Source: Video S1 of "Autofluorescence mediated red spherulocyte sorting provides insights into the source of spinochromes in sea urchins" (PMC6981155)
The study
The authors work on coelomocytes (coelomic fluid cells) of adult green sea urchins, Strongylocentrotus droebachiensis, and look for a way to separate live red spherule cells, which carry red pigment granules, from other coelomocytes such as colourless spherule cells.

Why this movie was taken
To follow the light emitted by live, unlabelled cells during prolonged illumination, before planning cell sorting. No dye or antibody was added. Deconvolved widefield images, 60x objective, single merged panel. Green: excitation 477/30, emission 527/44 nm. Red in the display is presumably the channel the paper calls orange: excitation 543.5/25, emission 593/36 nm. The cells are a mixed population; cell types are not labelled and there is no brightfield panel. The printed clock runs from 0 to 2964 s, about 26 s per movie frame. The scale bar is unlabelled, probably 10 µm.

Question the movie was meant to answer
How does the signal in each channel behave over time under continuous imaging, and where in the cells is it?

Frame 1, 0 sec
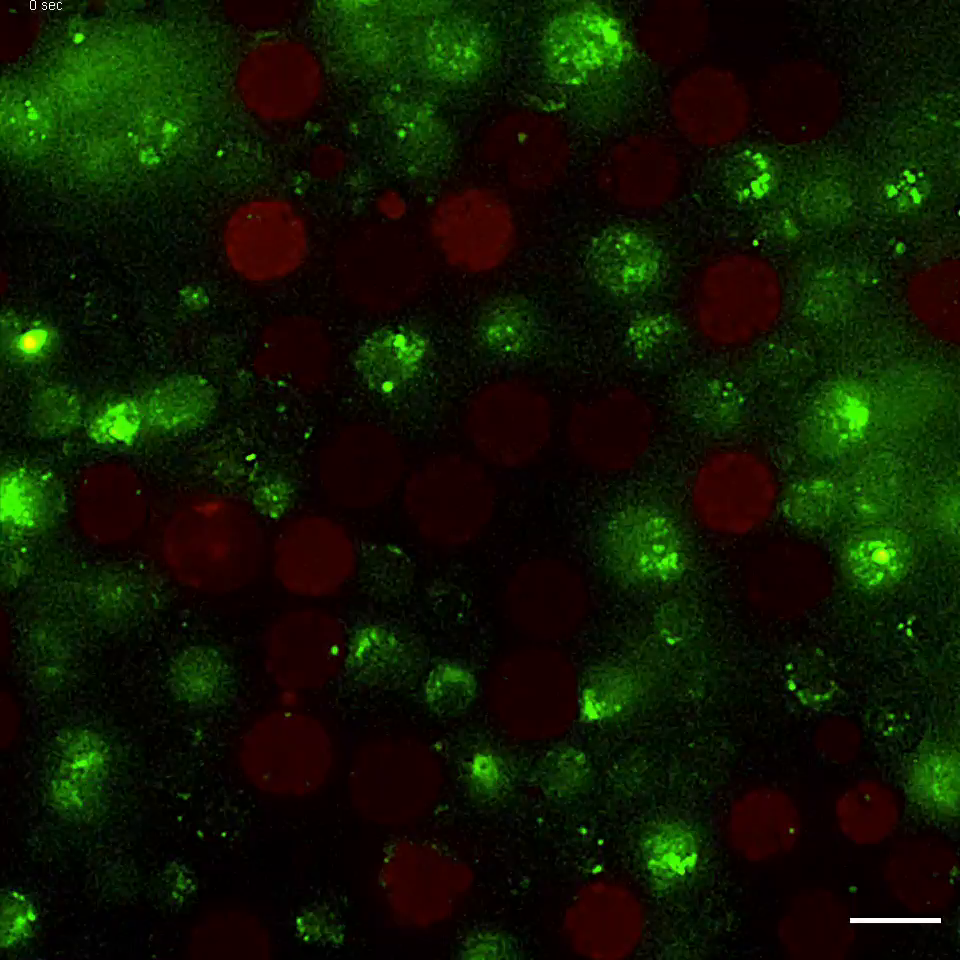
Sea urchin coelomocytes are the immune cells of the body cavity: phagocytes that engulf particles and clot, motile vibratile cells, and spherule cells packed with secretory granules. Red spherule cells store echinochrome and related naphthoquinones, known from other work as antimicrobial pigments released by degranulation. With no dye added, the cells' own molecules supply the light here, so prolonged illumination tests whether those emitters bleach, photoconvert or leave their granules, and whether they could guide sorting.

At the start, the cells already fall into two largely separate autofluorescent classes. One emits at 527 nm from bright puncta, often clustered to one side over a fainter haze, which places much of the emitter in granules or vesicles; flavins or lipofuscin-like material are possible sources. The other emits weakly at 593 nm and almost evenly across rounded, sharply bounded cells roughly 9 µm wide, if the bar is 10 µm. Their brightness varies severalfold, perhaps through differing pigment load or focal depth. Only a few compact spots are strong in both channels.

Most 593 nm cells look rounded and intact, without obvious bursting. Neither class can yet be named: display colour is not pigment colour, and naphthoquinones can absorb or quench light as well as emit it.

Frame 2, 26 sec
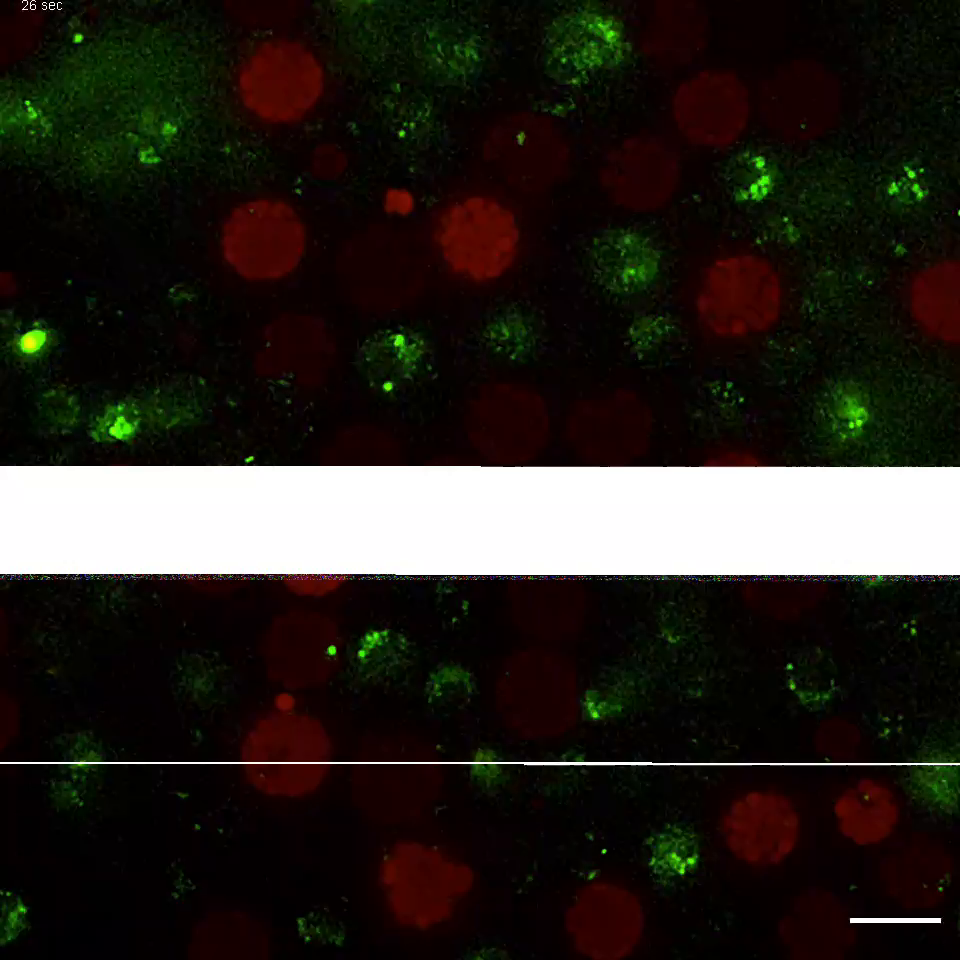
The 527 nm emitter is already fading. Within 26 s the diffuse haze loses about two-thirds of its signal and the puncta roughly a third to a half, although the puncta stay in place and now stand out. This fits rapid photobleaching of a dispersed pool, possibly oxidised flavins, with a more concentrated or photostable material in the granules, perhaps lipofuscin-like. A slight focal change could add to the loss, but it would not easily explain dimming across the whole field.

The 593 nm cells behave differently and already divide in two. About ten gain 40–65% in this single step, so their emitter is being switched on rather than bleached, while the others hold steady, including the brightest one at the start. Several of the gaining cells now show a mottled interior and scalloped edge, as expected for a cell packed with spherules. That revises my earlier "almost even" description and makes spherule cells a good candidate, though not yet red rather than colourless ones. None visibly bursts, but a corrupted band hides the cells across mid-field.

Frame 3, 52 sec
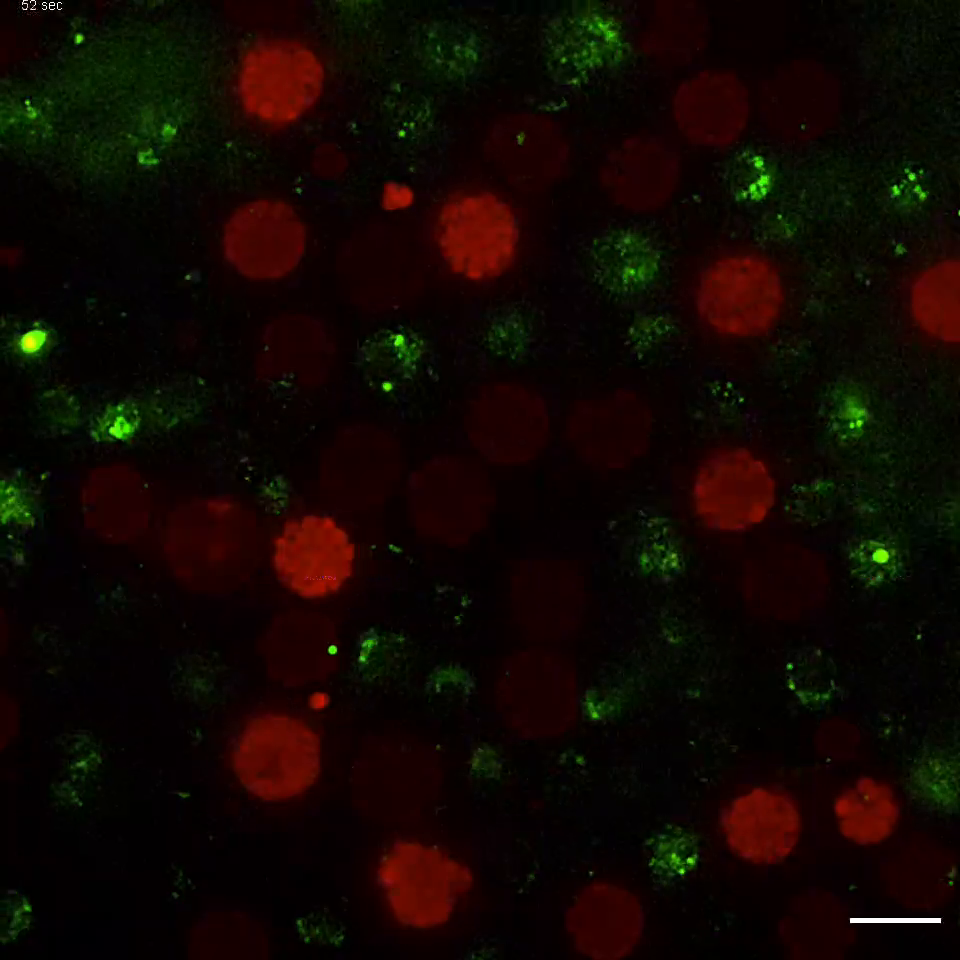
The granule-packed 593 nm cells keep gaining emission under the light, by a further 40–50% in this step. Their outlines stay fixed and neighbouring 527 nm puncta stay sharp, so refocusing is an unlikely cause. The smooth 593 nm cells do not change, and these include the cell that was brightest at the start, so the gain does not simply follow initial brightness; cell state or granule chemistry may decide it. Light probably converts a granule compound to a more emissive form, or relieves quenching as granule pH, packing or pigment absorption changes; these frames cannot separate these.

Lobed margins and fine dark gaps are clearer in several cells, including one newly visible at mid-field, placing the emitter in closely packed spherules. Two small bodies, about 2–3 µm if the bar is 10 µm, also emit at 593 nm, and one looks like a cluster of two or three spherules. The other has shifted roughly 3–4 µm beside a large cell, so it is free of that cell, perhaps a shed spherule or fragment, though no release was seen.

The 527 nm haze and puncta both go on fading, now more slowly.

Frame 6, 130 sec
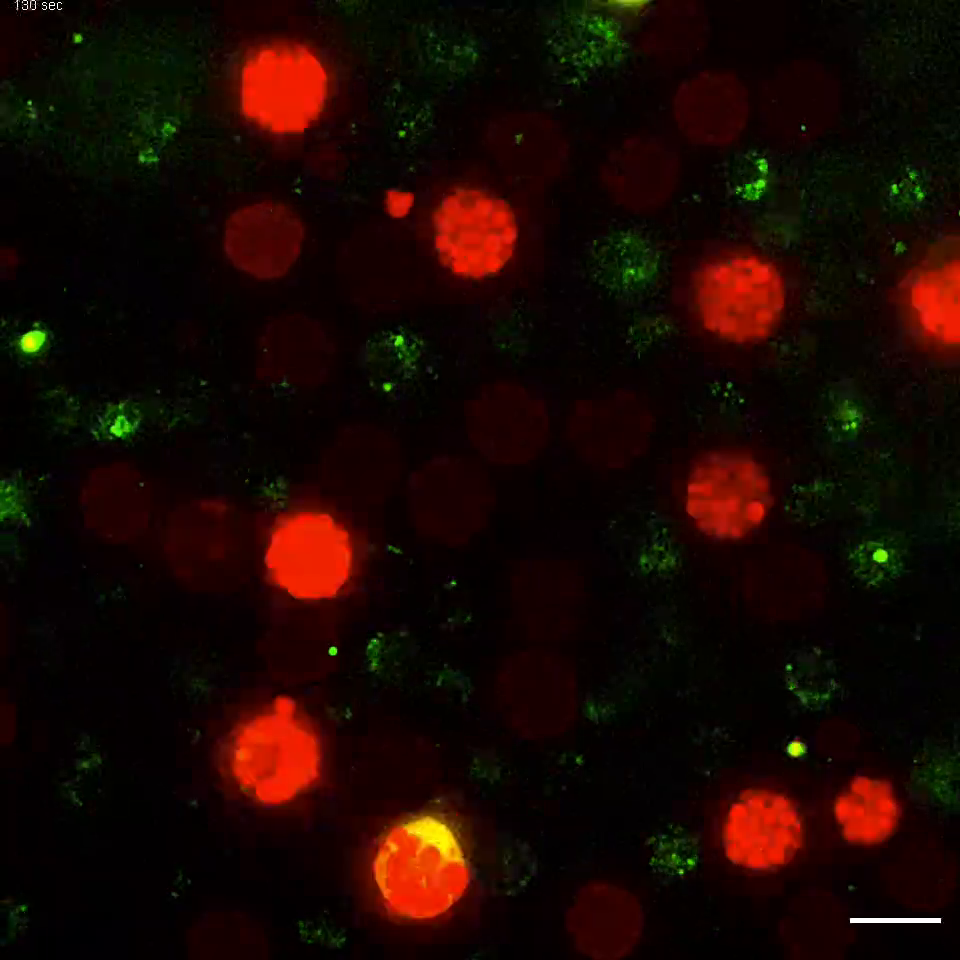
The 593 nm cells are splitting into two responses. The lobed, granule-packed cells climb steadily and several now saturate the display, while smooth cells, including moderately bright ones, stay almost flat, so cell type or granule chemistry probably decides the gain.

In one brightening cell, containment is probably failing. Its lobed outline rounds up, a faint 527 nm rim appears at about 104 s, and by 130 s a crescent emitting in both channels surrounds rounded bodies that still emit mainly at 593 nm, with faint haze just outside the cell. Equally bright cells lack this crescent, so simple bleed-through is unlikely. Photodamaged spherules may be leaking pigment or photoproducts into the cytoplasm, perhaps into a spherule-free pocket under the plasma membrane or into the nucleus, where pH or binding changes the emission, but the membrane breach itself is not seen.

One loose 593 nm body moves against a large cell, so this contact is not budding. In the 527 nm cells the puncta fade as well as the haze: the brightest have lost nearly half their signal since 52 s, so granular storage slows the photobleaching but does not prevent it.

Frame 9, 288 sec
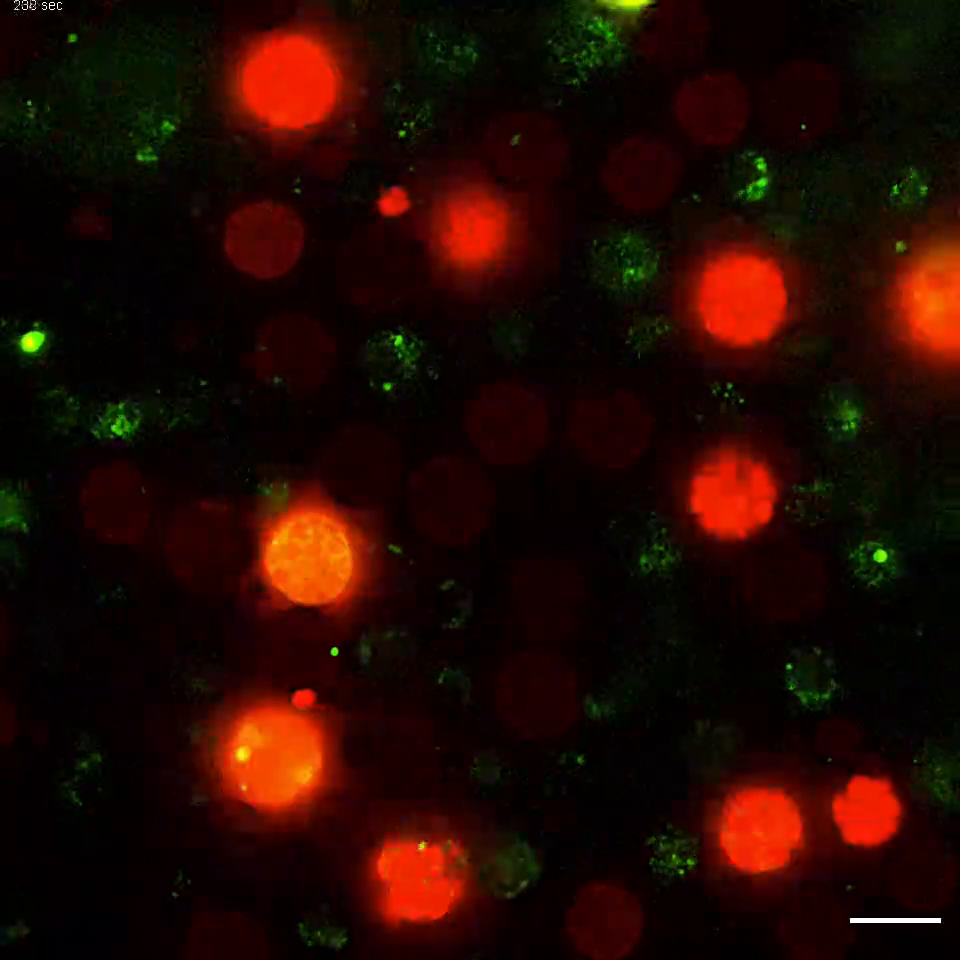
The cell with the crescent has lost its containment, which strengthens the leak idea. It holds the crescent for one more frame, then within about 26 s the pool emitting in both channels is gone. A ragged cluster of 593 nm bodies and one tiny dual-emitting spot remain. The plasma membrane probably ruptured and soluble material escaped, while many spherules stayed behind with their emitter; bleaching would rarely be so abrupt. Release itself was too fast to see.

Other granule-packed cells are following more gradually. Several lose their lobed margins and dark gaps, becoming round and smooth, as if spherules swell or leak, although display saturation may hide gaps. Two of them, and one at the field's edge, also gain 527 nm emission; one shows bright dual-emitting spots first. Equally saturated neighbours do not, suggesting a later photochemical state rather than simple bleed-through. The upper-central cell instead blurs steadily from 182 s while its neighbours stay sharp, so it is probably lifting out of the focal plane, and its soft edge should not be read as leakage.

Smooth, dim 593 nm cells change by no more than about a tenth, so this dose does not trigger every cell. The clock is blurred; 26 s steps give about 208 s, not 288 s.

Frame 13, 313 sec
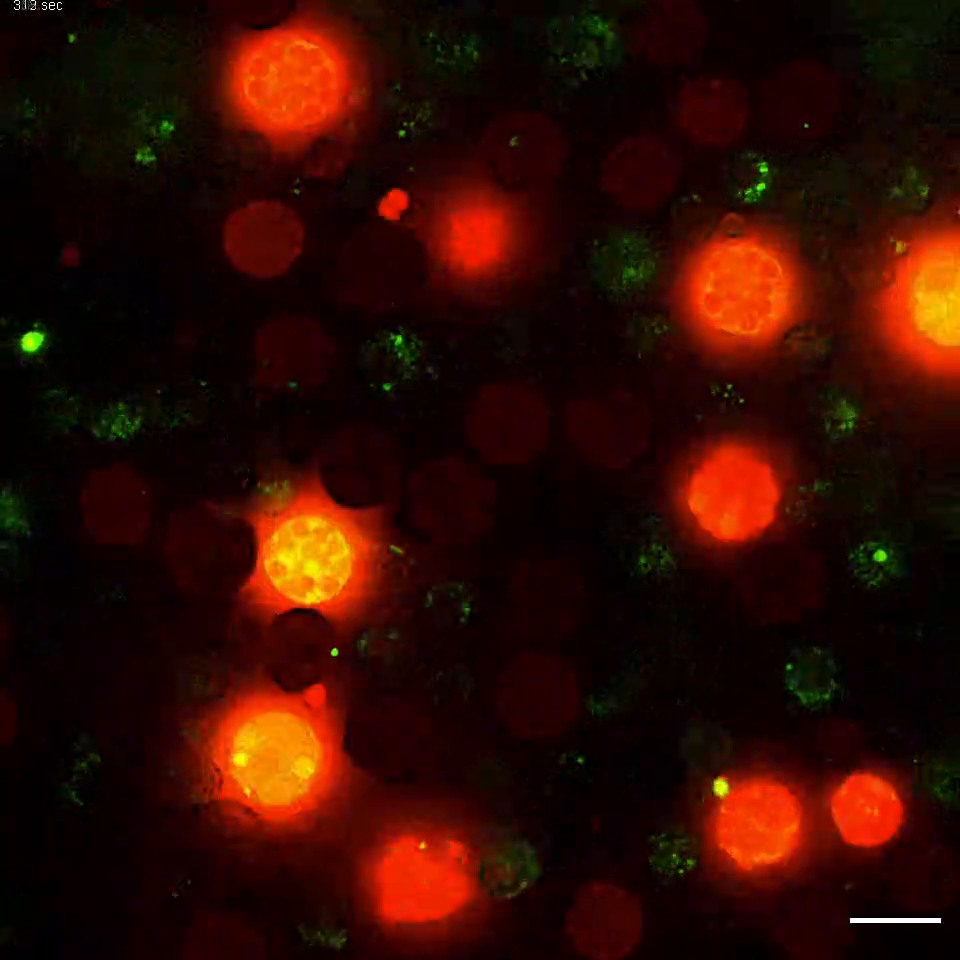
The granule-packed cells are now leaking pigment or its photoproducts on two levels: from spherules into the surrounding cytoplasm, and out of the cell. One after another they gain 527 nm emission, with the uppermost switching within the last 26 s. In several, a rim and network emitting in both channels outline rounded bodies that emit mainly at 593 nm. Spherules therefore remain distinct, so the earlier smooth look was at least partly saturation, not loss of granules. Binding or a new pH in the cytoplasm probably shifts the emission.

Around the most advanced cells, the 593 nm haze spreads and neighbouring cells stand out as sharp dark silhouettes. Blur alone would not spare them, so soluble emitter has probably reached the medium. The dark neighbours may exclude it behind intact membranes, or may be dense enough with pigment to block light from behind; red spherule cells in another recording from this study are almost opaque in brightfield.

The ruptured cell's remnant merges into a smoother 593 nm mass without regaining much 527 nm signal, consistent with lost cytoplasm. The dim, smooth cells rise only slightly, by roughly 10–25%, and stray light from bright neighbours may account for part of that. This clock reading supports about 208 s for the previous frame.

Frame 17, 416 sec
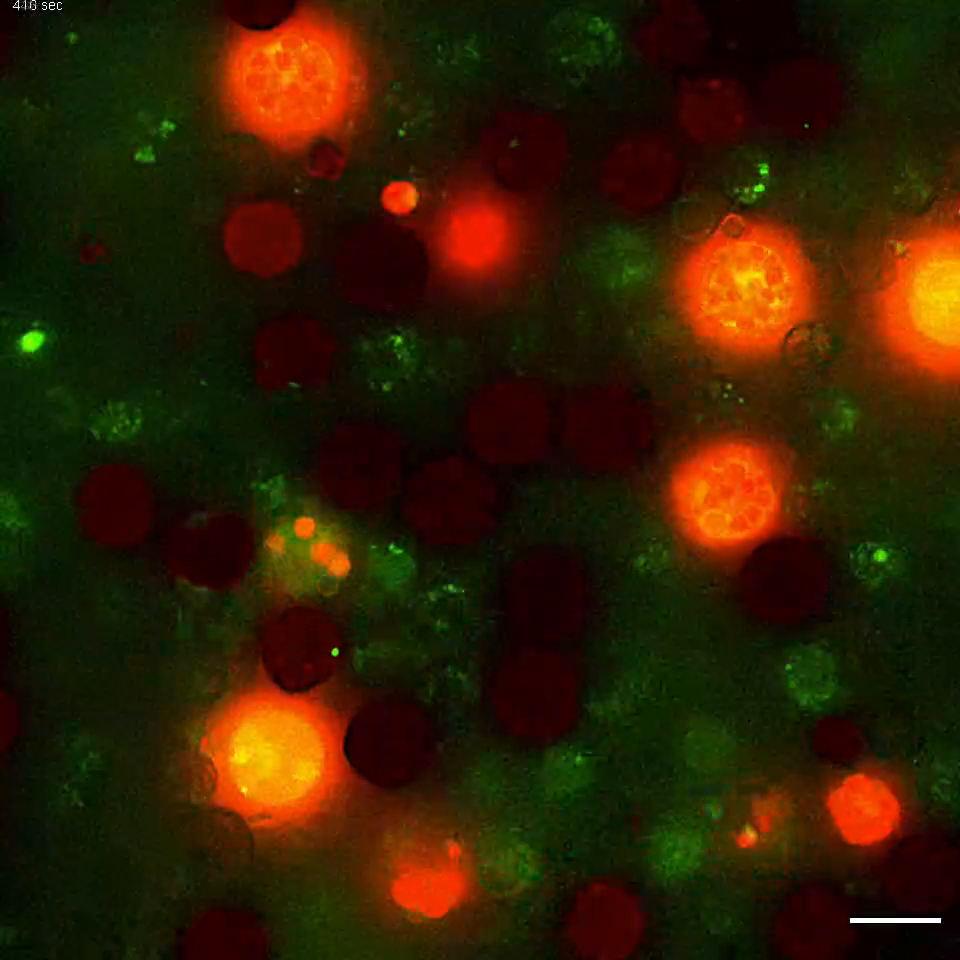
The granule-packed cells now progress from internal leakage to rupture. The left-hand cell with the strongest dual emission loses its surrounding 593 nm haze, then its soluble contents within about 26 s. Discrete spherules remain, then dwindle; one leaves only a faint ring, probably an emptied envelope. Two lower-right neighbours follow: one is reduced to fragments, while the other gains a dual-emitting network, then loses it and keeps a lobed 593 nm cluster. Leakage into cytoplasm therefore precedes lysis here, and spherules can empty afterwards.

As the first of these cells fails, 527 nm haze rises across the field, then partly declines. Existing 527 nm puncta gain no contrast at the same step, so released photoproduct spreading through the medium explains this better than a display rescaling. The haze adds almost as much signal over 527 nm cells as over open medium, but none over the dim 593 nm cells. Their pigment probably absorbs the light, though exclusion by an intact membrane could contribute.

The right-hand cell enters the network stage later. A free cluster of spherules beside the upper-central cell also rounds into a body nearly 4 µm wide with dual emission between its spherules, so a whole cell is not required, although a surrounding membrane probably is.

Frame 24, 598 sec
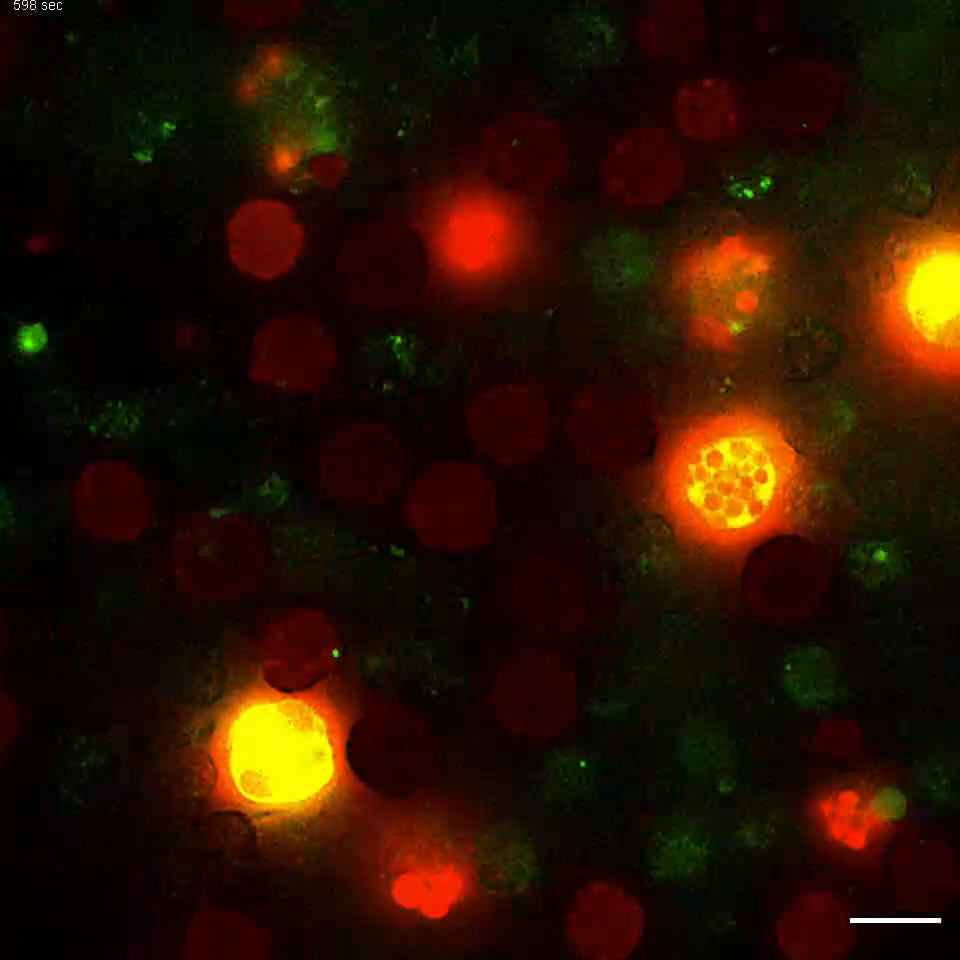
Two more granule-packed cells break down, each with a new homogenising stage. In the upper-right cell, the dual-emitting network collapses within about 26 s. Its contents blend into a smooth mass and then fade over roughly 130 s, leaving a few bodies, so loss is not always abrupt. The uppermost cell loses its network by 520 s and quickly becomes ragged debris. The 527 nm haze rises with each collapse, strongest near the failing cells, then clears; this strengthens release and dilution over display rescaling alone.

The mid-right cell remains contained. Its network climbs steadily in both channels until its spherules look dark against it, so emitter is probably still passing into cytoplasm. In the lower-left cell, distinct bodies dwindle inside a saturated interior, suggesting spherules dissolve or merge before lysis.

The lower-right cluster exposes a 4 µm dual-emitting body that becomes mainly 527 nm, perhaps a stained nucleus or bleb. Loose spherules vanish. Dim, smooth cells stay whole, some slightly brighter at 593 nm.

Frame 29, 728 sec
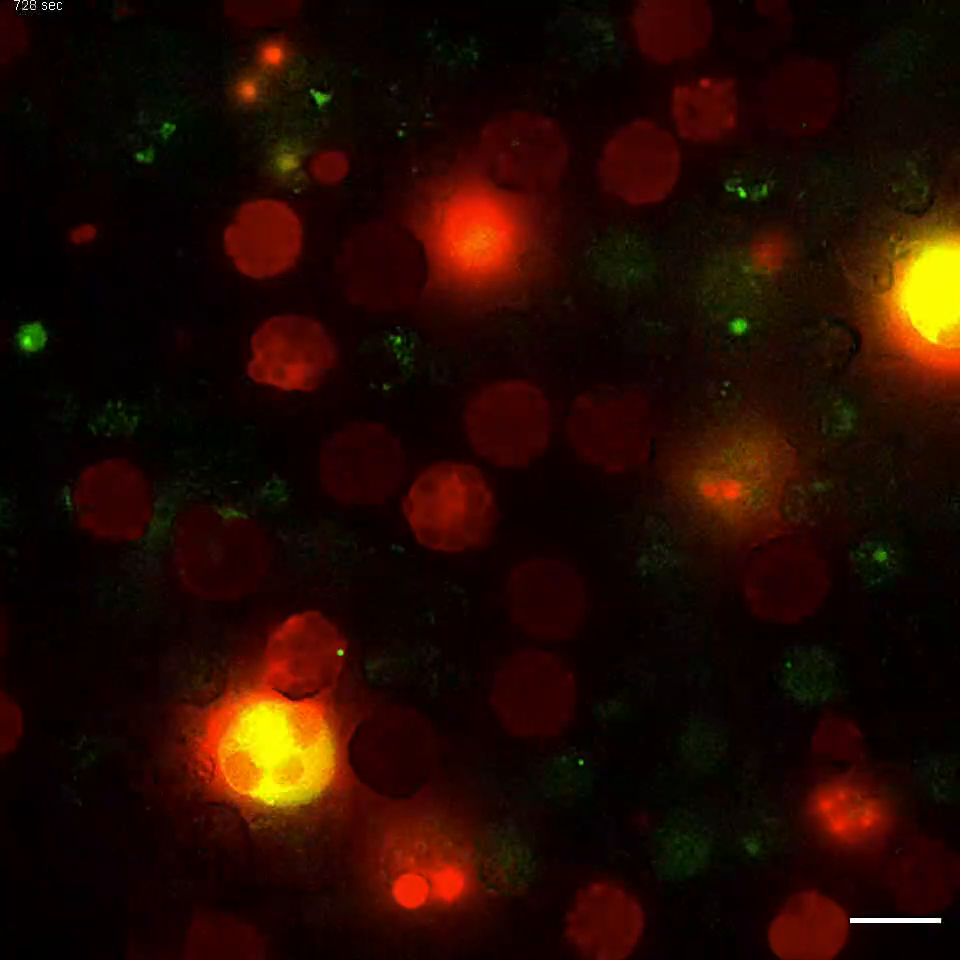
The mid-right cell completes the same sequence, so containment again fails before the spherules disappear. Its network drops within 26 s as 527 nm haze spreads around it; spherules then blend into the dual-emitting mass, leaving a faint remnant with two 593 nm bodies by 702 s. The lower-left cell gains a 527 nm halo, then abruptly loses signal in the last step, exposing a few large rounded bodies, probably swollen or fused spherules. No field-wide haze accompanies this loss, so release may be brief or local.

The dim, smooth 593 nm cells, which had been rising only slowly, now start to respond: several brighten clearly and turn mottled, one in mid-field doubling within 26 s. They may respond late to light, or photodamaged membranes may admit released pigment. Dark rounded patches inside suggest vesicles or spherules; neither cause nor identity is settled.

In the debris, some bodies lose 593 nm emission while 527 nm persists, suggesting a further photoproduct. The upper-central haloed cell now shows a trace of dual emission, perhaps early leakage.

